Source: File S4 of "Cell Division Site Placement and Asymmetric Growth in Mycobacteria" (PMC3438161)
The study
The authors use live-cell time-lapse imaging of the rod-shaped bacterium Mycobacterium smegmatis to study how cells elongate and how they choose where to divide.

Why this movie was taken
It is one of several sequences following a cell wall synthesis marker in live cells. The strain is mc2 155 carrying a tetracycline-inducible fusion of M. tuberculosis PBP1a, a peptidoglycan synthesis enzyme, to mCherry, induced with 20 ng/ml tetracycline for 3.5 h before imaging. Cells grow under broth with 0.6% Noble agar at 37°C on an inverted widefield microscope. Red is PBP1a-mCherry; the blue image with dark cells is presumably the transmitted-light (phase contrast/bright field) channel, though the colours are not explained. Single panel. Images were taken every 10 min; the printed clock, apparently h:min:s, runs from 00:00:00 to about 06:00:22. The E-shaped mark at lower right is probably a panel letter; no scale is given.

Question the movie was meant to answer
Where is the PBP1a-mCherry signal in each cell over time, and does its distribution relate to cell length?

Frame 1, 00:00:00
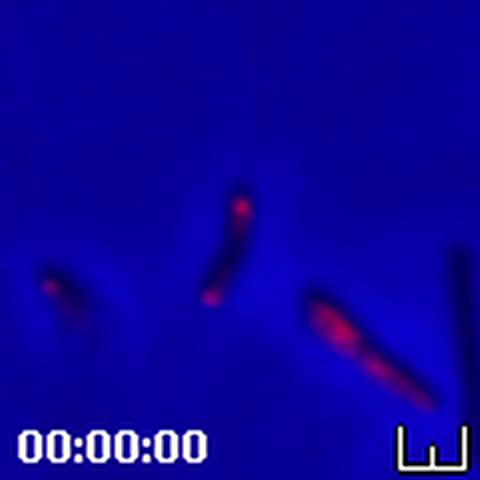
Mycobacterial rods lengthen by inserting new wall near their poles. Other work shows that they lack MreB, which guides sidewall growth in many rods, and that the polar scaffold Wag31 (DivIVA) organises synthesis at the tips. PBP1a is a membrane-anchored enzyme that polymerises glycan strands and crosslinks their peptides. At division, wall synthesis also moves to the septum, which becomes two new poles. The induced mCherry fusion, probably made alongside the native enzyme, reports where PBP1a sits, not how active it is. The experiment asks whether that placement changes as cells lengthen.

At the start, the cells differ in how they distribute PBP1a. The central rod concentrates it at both poles and leaves its middle depleted, as expected if both tips hold wall-building machinery and no septum has been loaded. The shorter cell beside it has one clear polar focus, with weak signal toward the other end. The longer rod carries signal along much of its length, strongest near the middle on either side of a dimmer, narrower gap; it may be dividing or already two daughters, and its broad signal could reflect excess fusion. The rod at the field edge shows no detectable fusion, so induction is probably uneven.

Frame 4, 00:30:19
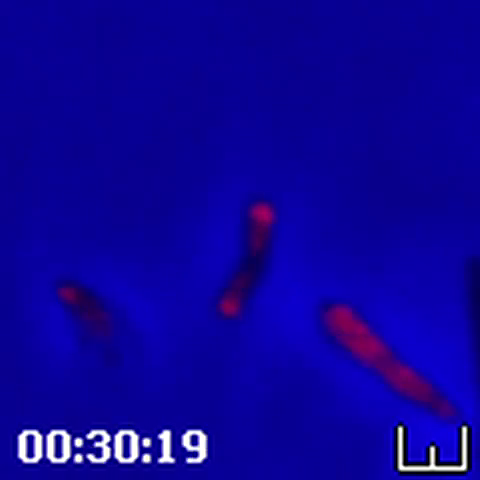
The central rod keeps PBP1a at both poles for the whole half hour, so the bipolar pattern is stable rather than a passing cluster. Weak signal now reaches further inward from each tip, but the middle stays depleted, with no sign that this cell is loading a division site. Its length has not measurably changed. M. smegmatis usually takes around three hours to double, so little growth is expected yet, and a lasting polar pool does not by itself show that wall is being inserted.

The long rod now carries the fusion more evenly, including up to its broader pole, and the dim gap is less distinct. That weakens the earlier suggestion of two separate daughters, though a septum remains possible; PBP1a may be spreading through the membrane, but changing focus and channel alignment could also smooth the pattern. The short cell still favours one pole, with its far end poorly focused, so its asymmetry is uncertain.

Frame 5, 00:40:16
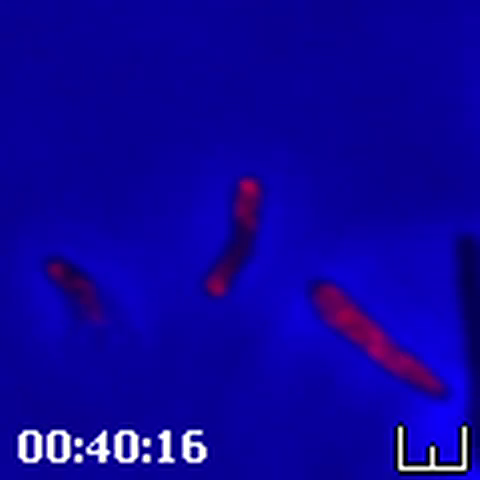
The long rod redistributes its PBP1a within ten minutes: the broader pole dims, while brighter patches sit behind it and near the narrowed waist, at or close to the earlier dim gap. This enzyme could be collecting at a division site, but several patches lie along the body rather than a single sharp band. Movement of membrane-bound fusion or a small focus change could explain them equally well, so the patch near the waist needs to persist before it counts as septal loading.

The central rod still holds PBP1a at both poles, but the zone behind one tip is now more filled, leaving an off-centre depleted stretch. The fusion may be occupying the subpolar membrane, near where mycobacteria are known to insert new wall. Its slightly greater apparent length is too small to establish elongation. The short cell carries weak signal along its body as well as at its pole, making its pattern less strictly unipolar.

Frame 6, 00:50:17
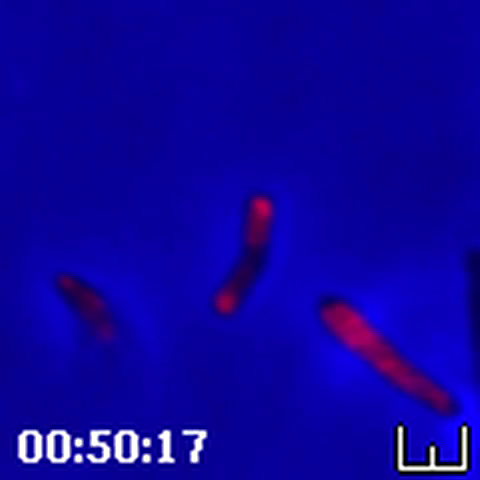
The long rod still hasn't gathered PBP1a into a division band. The patch near its waist persists but is smaller and weaker than ten minutes ago, while the strongest signal now fills a broad zone behind the wider pole. A septum being loaded should hold its signal at one place and sharpen it, so this weakens the septal reading. More probably, abundant membrane-bound fusion is shifting among loose patches, although a focus change could also alter their relative strength. The dark cap beyond the signal at the wider pole may not be truly enzyme-free, because the two channels look slightly offset.

The central rod keeps compact PBP1a pools at both tips and a depleted middle, with no clear lengthening, so its bipolar placement has now lasted 50 minutes. The short cell's polar focus has faded to about the level of its body and far end, so its early one-poled pattern was not stable, or depended on focus.

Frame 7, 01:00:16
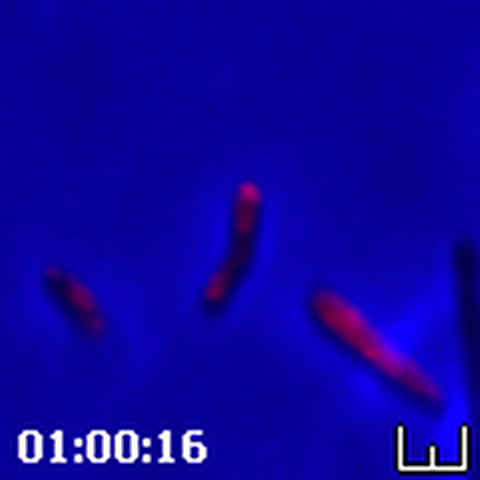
The cells mostly hold their PBP1a patterns over these ten minutes. All of them shift together, so none is moving on its own, and the fusion image now sits to one side of every cell body, so enzyme-free rims or caps cannot be trusted. The long rod's dark cap at its wider pole has disappeared while a dark margin has opened along its flank, which supports treating that cap as a channel offset.

The long rod keeps a small PBP1a patch near its waist, now seen for about twenty minutes, while the broad pool behind its wider pole looks weaker. This persistence keeps a division site possible, but the patch has not sharpened into a band, and the apparent notch beside it coincides with bright halo, so constriction is unproven.

The central rod remains bipolar, with one pole now brighter. Single ten-minute steps are too small to measure reliably, but its polar foci are now roughly 10% farther apart than at the start, the first sign that this bipolar cell is elongating. The short cell carries most signal along its body, further weakening its early one-poled pattern.

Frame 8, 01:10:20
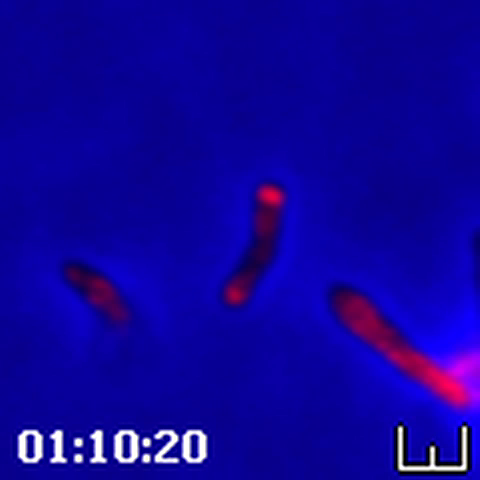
The central rod's PBP1a now resolves into two compact polar caps over a depleted middle, with one pole still brighter. Signal and cell outline coincide better here, so this is firmer evidence that the enzyme sits right at the tips, perhaps held by polar wall-building machinery. The distance between the caps hardly changes in these ten minutes, but it stays about a tenth greater than at the start. The cell's total fusion signal has roughly doubled over the same 70 minutes, while the long rod's broad body has not brightened, so this cell is probably still accumulating induced enzyme; better focus may add to the latest brightening.

In the long rod the fusion's balance reverses: signal rises from the waist to the narrower pole and is strongest near that tip, while the broader end is comparatively dim. PBP1a may have accumulated there, but a bright haze just outside the cell could add light to the tip. The waist patch has merged into this continuous signal, further weakening the case for a loaded septum.

The short cell still carries modest signal mainly along its body. All cells shifted together again, carrying the unlabelled rod nearly out of the field.

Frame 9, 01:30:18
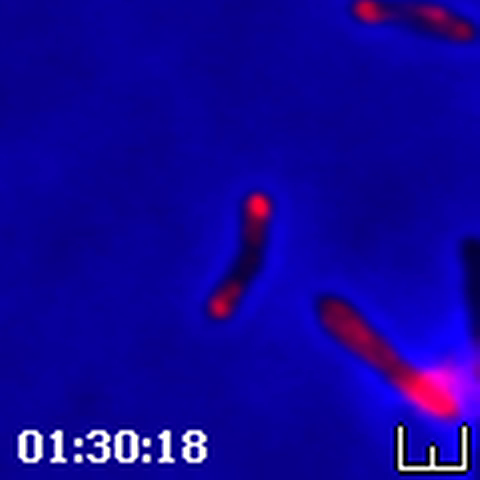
The central rod still holds PBP1a at both poles after 90 minutes, with one pole brighter and the middle depleted. Behind the dimmer pole, a second small patch now extends the enzyme inward, perhaps into the subpolar zone where wall is inserted. The cell is elongating: its poles are about 13% farther apart than at the start, and its outline has lengthened by a similar fraction. Growth therefore proceeds while PBP1a is bipolar and no internal site has formed.

In the long rod, the waist is now dim and its earlier patch is gone, so PBP1a did not build a lasting septal band there. The narrower pole is intensely bright, but haze bright in both channels overlaps it, probably from an out-of-focus object, so enzyme recruitment cannot be inferred.

The short cell has disappeared, probably dislodged, although lysis is possible. A longer rod has arrived at the opposite side of the field, farther than the common shift explains, so it likely moved in loose. It too carries PBP1a at both ends, strongest at one, plus a patch behind the weaker pole, giving a second example of uneven bipolar placement.

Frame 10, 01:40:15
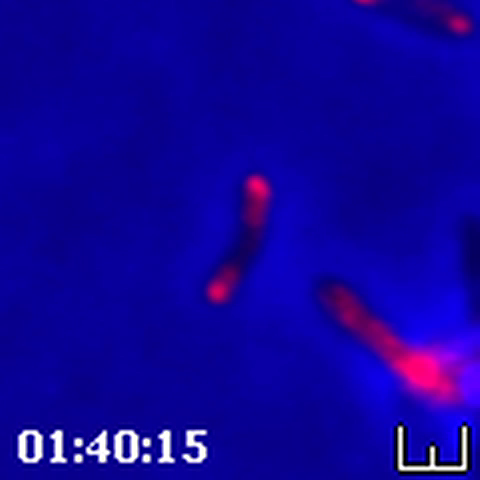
The central rod still concentrates PBP1a at both tips, and the enzyme's reach behind them is now more continuous. The separate patch behind the dimmer pole has merged into a graded tail, and the opposite pole has a similar tail. This fits a pool spanning tip and subpolar membrane, though slight blur could also join them. The middle stays depleted, so no division site is being loaded. The gap between the poles is now nearly a fifth wider than at the start, so the cell is lengthening slowly but steadily with only its poles loaded.

In the long rod, the strongest signal now lies behind the narrower tip rather than at it. Such an unstable peak, still overlapped by haze, argues against lasting polar recruitment. Moderate signal has returned around the waist, so its earlier dimness was not lasting either; loose patches remain likelier than a septum.

The newly arrived rod shifts less than its neighbours, supporting its being loose. Its visible pole is now a compact focus while the patch behind it has faded, so that patch was transient or focus-dependent.

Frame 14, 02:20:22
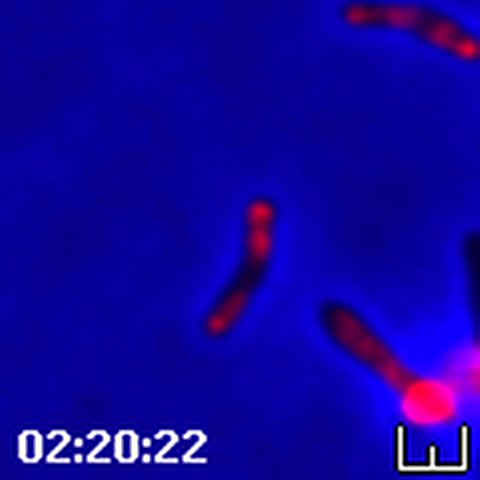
The central rod keeps elongating: its polar PBP1a foci move about 7% farther apart over 40 minutes, and they are now more than a quarter farther apart than at the start. The growth is modest beside the usual three-hour doubling. Behind its brighter pole, the fusion gathers into a second patch that is faint at first, persists for at least 20 minutes and now rivals the dimmed tip. The enzyme may be concentrating in the subpolar zone where new wall is inserted. An early off-centre septum is possible but less likely, since the patch is broad and no constriction shows. The middle stays depleted.

The newly arrived rod also carries both polar foci plus patches inward. The patch behind its visible pole has returned, so its earlier fading was probably a focus effect. Its fusion dims here together with the other two labelled rods', so the central rod's dimmer tip probably reflects focus rather than enzyme loss.

The long rod keeps weak, diffuse PBP1a with no waist band. A compact, intensely fluorescent object overlies its narrower end, but transmitted light shows the rod tapering through to its tip beneath it. The object is therefore probably something adhering, and it prevents judging enzyme recruitment at that pole.

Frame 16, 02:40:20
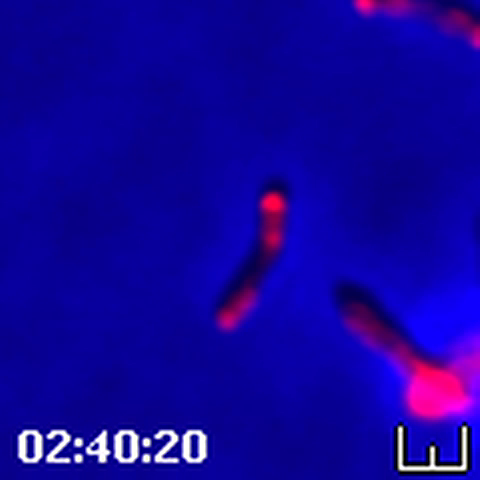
The central rod again concentrates PBP1a most strongly at its brighter pole, reversing the near-equality with the patch behind it. The newly arrived rod's tips brighten in step, so better focus probably explains part of this. The central rod's patch has weakened and become more compact, but it has now lasted at least 40 minutes without forming a clear constricted band. A division site there therefore remains unproven.

The rod's polar foci are about 4–5% farther apart, continuing its elongation to about a third beyond its starting separation. Most of the increase lies between the brighter tip and the patch, while the patch's distance from the opposite pole hardly changes. The patch's shifting shape makes its centre a poor landmark, however, so this does not show which tip is growing. Toward the other pole, PBP1a also reaches inward, leaving the middle depleted.

The dark cap now beyond the brighter tip reflects renewed channel offset, since all cells show it. The long rod still carries diffuse fusion without a waist band.

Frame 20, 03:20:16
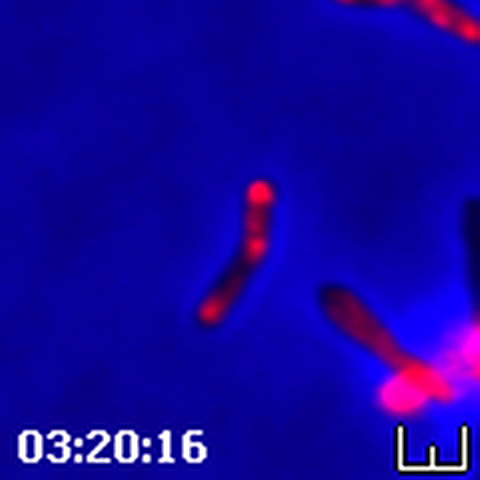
The central rod has gathered PBP1a into a sharper focus at its bend, roughly two-fifths of the way from its brighter pole. This site was briefly visible together with a patch nearer the tip, and has stayed in nearly the same place for at least ten minutes, so a new cluster probably formed while the older one faded. It may be an early off-centre septum, which other work finds in mycobacteria (PMC5871693), but no clear band or constriction shows yet.

The polar foci are about 3–4% farther apart over 40 minutes, continuing the slow elongation to nearly 1.4 times their starting separation. The internal patches shift between times far more than the cell grows, so they reflect clusters forming and fading rather than fixed points in the wall.

Both poles keep PBP1a, with the weaker one now more compact and a depleted stretch between it and the bend. The long rod keeps diffuse fusion without a waist band. The bright object now sits beside its narrower end rather than over it, as expected of something adhering to the cell and not of a tilted pole.

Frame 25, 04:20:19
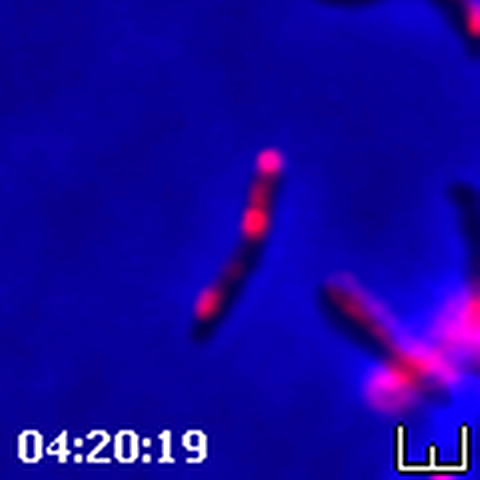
The central rod keeps elongating, somewhat faster than before: its polar PBP1a foci, measured along the body, move about 17% farther apart over the hour, while the bend opens from about 147° to 164°. The fusion at the former bend grows into a compact focus that, like the brighter pole, reaches the brightest level the display can show. The focus has lasted an hour at about two-fifths of the cell's length, so an off-centre division site being loaded is now the likelier reading. Constriction isn't visible, so a septum isn't proven.

Both poles move away from this focus, as expected if wall is added toward both tips, assuming the focus stays fixed in the wall. The side with the weaker pole gains roughly three times as much length, suggesting that PBP1a brightness doesn't simply track growth. A small patch between the focus and the brighter pole appears and fades, whereas the focus persists.

The long rod keeps diffuse fusion without a waist band. Dark margins now beside all the cells reflect channel offset, so the weaker pole hasn't necessarily lost PBP1a from its tip.

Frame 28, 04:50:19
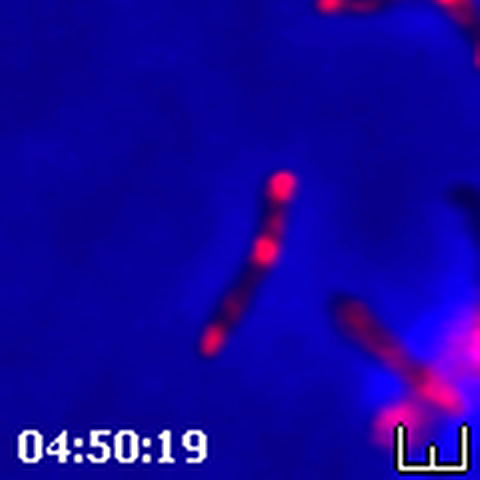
The central rod keeps elongating while PBP1a holds at its off-centre site. Its polar foci move about 8% farther apart in 30 minutes, close to the previous hour's rate. Both sides of the internal focus gain a similar fraction of their length, although not evenly from step to step, so the focus stays at about two-fifths of the cell's length. After 90 minutes there, it and the brighter pole both remain at the display's brightest level, so they cannot be ranked, but its persistence further supports the loading of a division site that would give unequal daughters. The cell doesn't visibly narrow there, so either constriction hasn't begun or the resolution is too low to show it.

With the channels better aligned, the weaker pole's PBP1a again sits at its tip, confirming that the earlier dark cap was offset. Both arms carry only faint fusion between the three foci.

The long rod still lacks a waist band. Its narrower end is now clearer beside the bright object and carries more signal than its body, but nearby haze prevents calling this polar recruitment.

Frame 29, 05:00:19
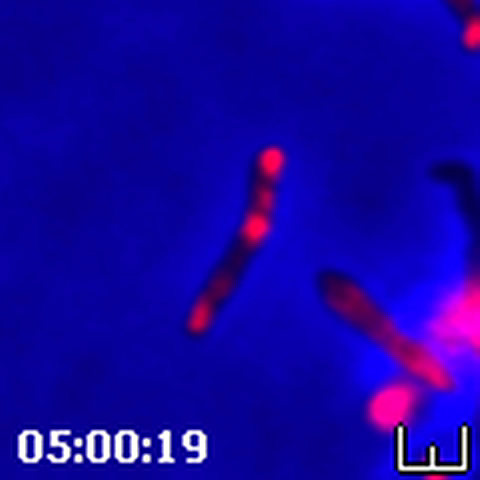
The central rod is still elongating at about its recent pace: its polar PBP1a foci are roughly 3–4% farther apart in ten minutes. The internal focus, now about 100 minutes old, remains two-fifths of the way from the brighter pole. That stability while the cell lengthens favours an anchored division site over a drifting cluster, although no narrowing proves a septum. PBP1a between this site and the brighter pole is slightly stronger, but a similar patch came and went earlier, so it isn't evidence for a second site. The weaker pole keeps a short inward tail.

The long rod's narrower end now tapers clear of the bright object, confirming that they are separate. Its fusion rises gradually toward that end without forming a compact tip focus, which further weakens the case for polar recruitment.

The unlabelled rod at the field edge now has a hooked end turning into the field; that end was nearly straight earlier, and the hook has been forming over about the last hour. It has probably grown at this tip and bent, still without detectable fusion outside the haze. That fits uneven induction and suggests that growth doesn't depend on visible fusion.

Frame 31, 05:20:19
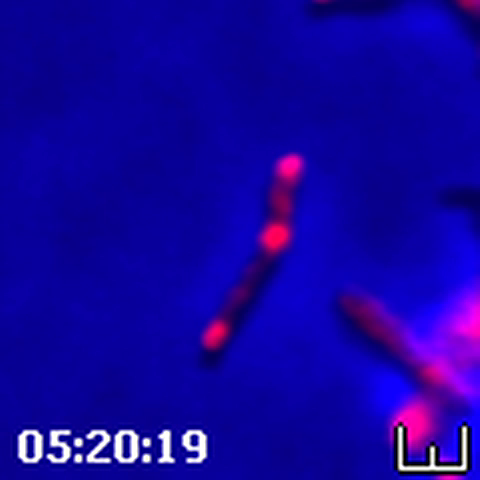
The central rod keeps lengthening while its off-centre PBP1a focus holds its place: its polar foci move about 3% farther apart in 20 minutes, a little slower than the recent pace, and most of this comes in the first ten. The focus, now about two hours old, stays just under two-fifths of the way from the brighter pole and remains compact; both sit at the display's brightest level. A site held this long in a growing cell still fits a loaded septum, but with no visible pinch, division hasn't been shown to start.

Both arms lengthen by similar fractions, so neither end clearly outgrows the other here. The weaker pole's PBP1a loses its inward tail and tightens into a rounder, brighter focus. The patch between the internal focus and the brighter pole becomes more diffuse, supporting a transient pool rather than a second site.

A dark cap beyond the weaker pole and matching margins on the other cells show renewed channel offset, not enzyme loss from the tip. The long rod's signal gathers behind its narrower end, but overlapping haze prevents calling this a division site.

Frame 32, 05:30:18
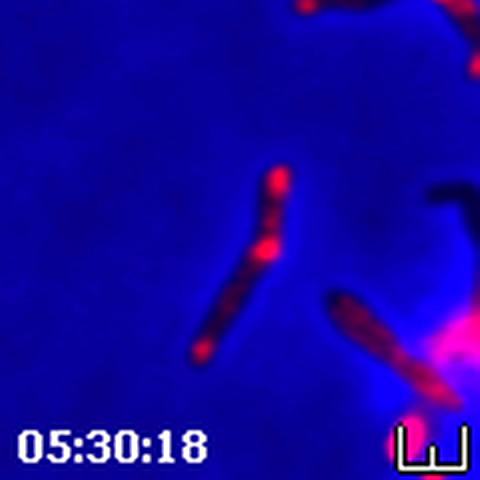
The central rod keeps elongating with PBP1a at both poles and at the same off-centre site. Its polar foci move about 3% farther apart in ten minutes, nearly all in the longer arm, although one step of unequal gain is within earlier fluctuation. The internal focus, now about 130 minutes old, still lies just under two-fifths of the way from the brighter pole. It now spans the cell obliquely at the bend, as a septal ring seen edge-on might. No pinch is visible; the sharper outline is if anything slightly wider at this site, with a corner on the outer side of the bend. Division still hasn't been shown.

With the channels better aligned, the weaker pole's fusion again reaches the tip, though it looks smaller and dimmer. The faint patch in the shorter arm remains diffuse.

The long rod's fusion now extends smoothly into its narrower end, so the earlier gathering there wasn't a division site. Two fluorescent foci at the field edge are probably the two ends of the newly arrived rod, which has curved so that its middle lies outside the field. The hooked rod's exposed body still shows no fusion.

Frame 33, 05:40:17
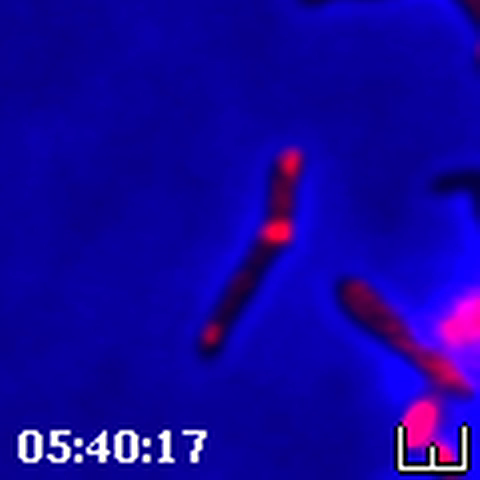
The central rod now shows brighter PBP1a at its off-centre site than at either pole. Both polar foci have shrunk and dimmed, while the internal focus stays intense and forms a short band across nearly the full cell width, roughly perpendicular to the shorter arm. A ring of septal enzyme seen edge-on would look like this, so the division-site reading strengthens after about 140 minutes. The change need not be a transfer from tips to septum: the cell's total fusion signal has fallen since ten minutes ago and the internal focus has not gained measurably, though its centre is too bright to measure well. Focus, tilt or real loss of fusion could dim the poles. No pinch is resolved, and the outline stays slightly wider at the site.

The cell is still elongating: its polar foci move about 2% farther apart, again in the longer arm, leaving the site just under two-fifths from the brighter pole. The shorter arm's patch has smoothed into diffuse signal. The dark cap beyond the weaker pole is renewed channel offset.

The long rod keeps diffuse fusion, rising toward its narrower end, with no waist band.

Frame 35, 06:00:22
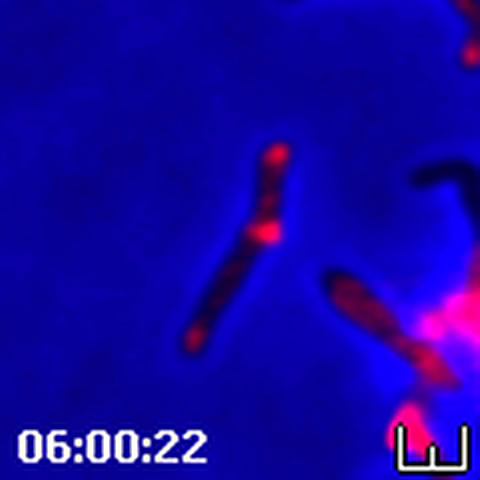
The central rod keeps its brightest PBP1a pool at the off-centre site, now about 160 minutes old, so the stronger internal signal was not a one-frame effect. The poles and arms stay dim and the cell's total signal is over a third below its level at 05:20:19, while the long rod's is little changed, so a dimming common to all cells is unlikely; this rod may be losing fusion outside the site.

The wall is also changing shape there. The cell kinks more sharply, from about 159° to 151°, and its outer corner bulges until it is about a fifth wider than during the previous hour, with the brightest part of the focus in the bulge. This could be a septum whose new pole has begun to push outward. It could also be an extra growing pole: excess PonA1, probably this same enzyme, induces ectopic poles (PMC4483258), and in a sister recording a PBP1a-rich bend grows into a side projection. No pinch or separation is visible by the end.

The polar foci move about 7% farther apart in 20 minutes. The shorter arm gains slightly more, so the recent bias toward the longer arm was not lasting. They finish about 2.1 times as far apart as at the start, over six hours. One cell can't separate length from elapsed time. The long rod has a narrow waist but still no PBP1a band there, so this pattern isn't universal here.

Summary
Mycobacterial rods are known to lengthen near their poles, then build septa that become new poles. PBP1a-mCherry shows where one wall-building enzyme sits, not its activity. The central rod begins with PBP1a at both tips and little at its middle (00:00:00). It lengthens slowly from early on, about 13% by 01:30:18 and a third by 02:40:20, while its total fusion rises several-fold and patches behind the poles come and go. By 03:20:16 a cluster near the bend becomes a lasting third focus. It stays about two-fifths from the brighter pole as both arms lengthen, and outshines both poles from 05:40:17. Late on, the outline there kinks and bulges instead of pinching. This fits an off-centre septum with a new pole starting to push out, but an extra growing pole is also possible; no separation appears. The polar foci end about 2.1 times as far apart, so the cell takes nearly six hours to double. The long rod keeps diffuse, shifting fusion, and some cells show none.

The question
The movie answers this partly. In the central rod, PBP1a sits at both poles while the cell is short (00:00:00, 01:00:16), with transient inward patches at intermediate length (02:40:20). A lasting internal focus begins around 03:20:16, when the poles are about 1.4 times their starting separation, and is plain at 05:00:19 and 06:00:22. Length and distribution therefore change together in this cell, but length cannot be separated from time, cell-cycle stage or accumulating fusion. The long rod is longer than the central rod at first, yet has no lasting internal band, so length alone does not predict the pattern. The study's own caption to a sister recording says internal spots occur in cells of various lengths. Only one complete rod can be followed growing, and channel offset limits judgement of tips.

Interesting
1. The internal focus forms where the central rod was already bent, and the outer corner of that bend later bulges (05:30:18, 06:00:22). The bend might mark an inherited wall feature; surface wave troughs are reported to set division sites (PMC5871693). Alternatively, excess PBP1a may be starting an ectopic pole, as excess PonA1 does (PMC4483258). Low confidence: one cell. Test by imaging FtsZ and Wag31 with PBP1a at several inducer levels, continuing until the cells separate or branch.

2. The long rod, with diffuse fusion, shows no measurable lengthening over six hours, and its fusion fades by roughly a quarter while the central rod's rises several-fold. It may be damaged, dormant or burdened by excess fusion, or diffuse enzyme may reflect lost polar organisation. Lack of clear growth is moderately certain; its cause isn't. Test by combining a viability dye, fluorescent D-amino acid labelling of new wall and an inducer series, with Wag31 imaging.

3. The poles dim as the internal focus comes to dominate (05:40:17, 06:00:22), but the cell's total signal falls by over a third and the internal focus does not measurably gain. Selective loss from poles and arms, with fusion retained at the internal site, is therefore at least as likely as transfer. Low confidence, because the focus saturates the display and focal plane could contribute. Test with unsaturated z-stacks and photoconvertible PBP1a at the poles.

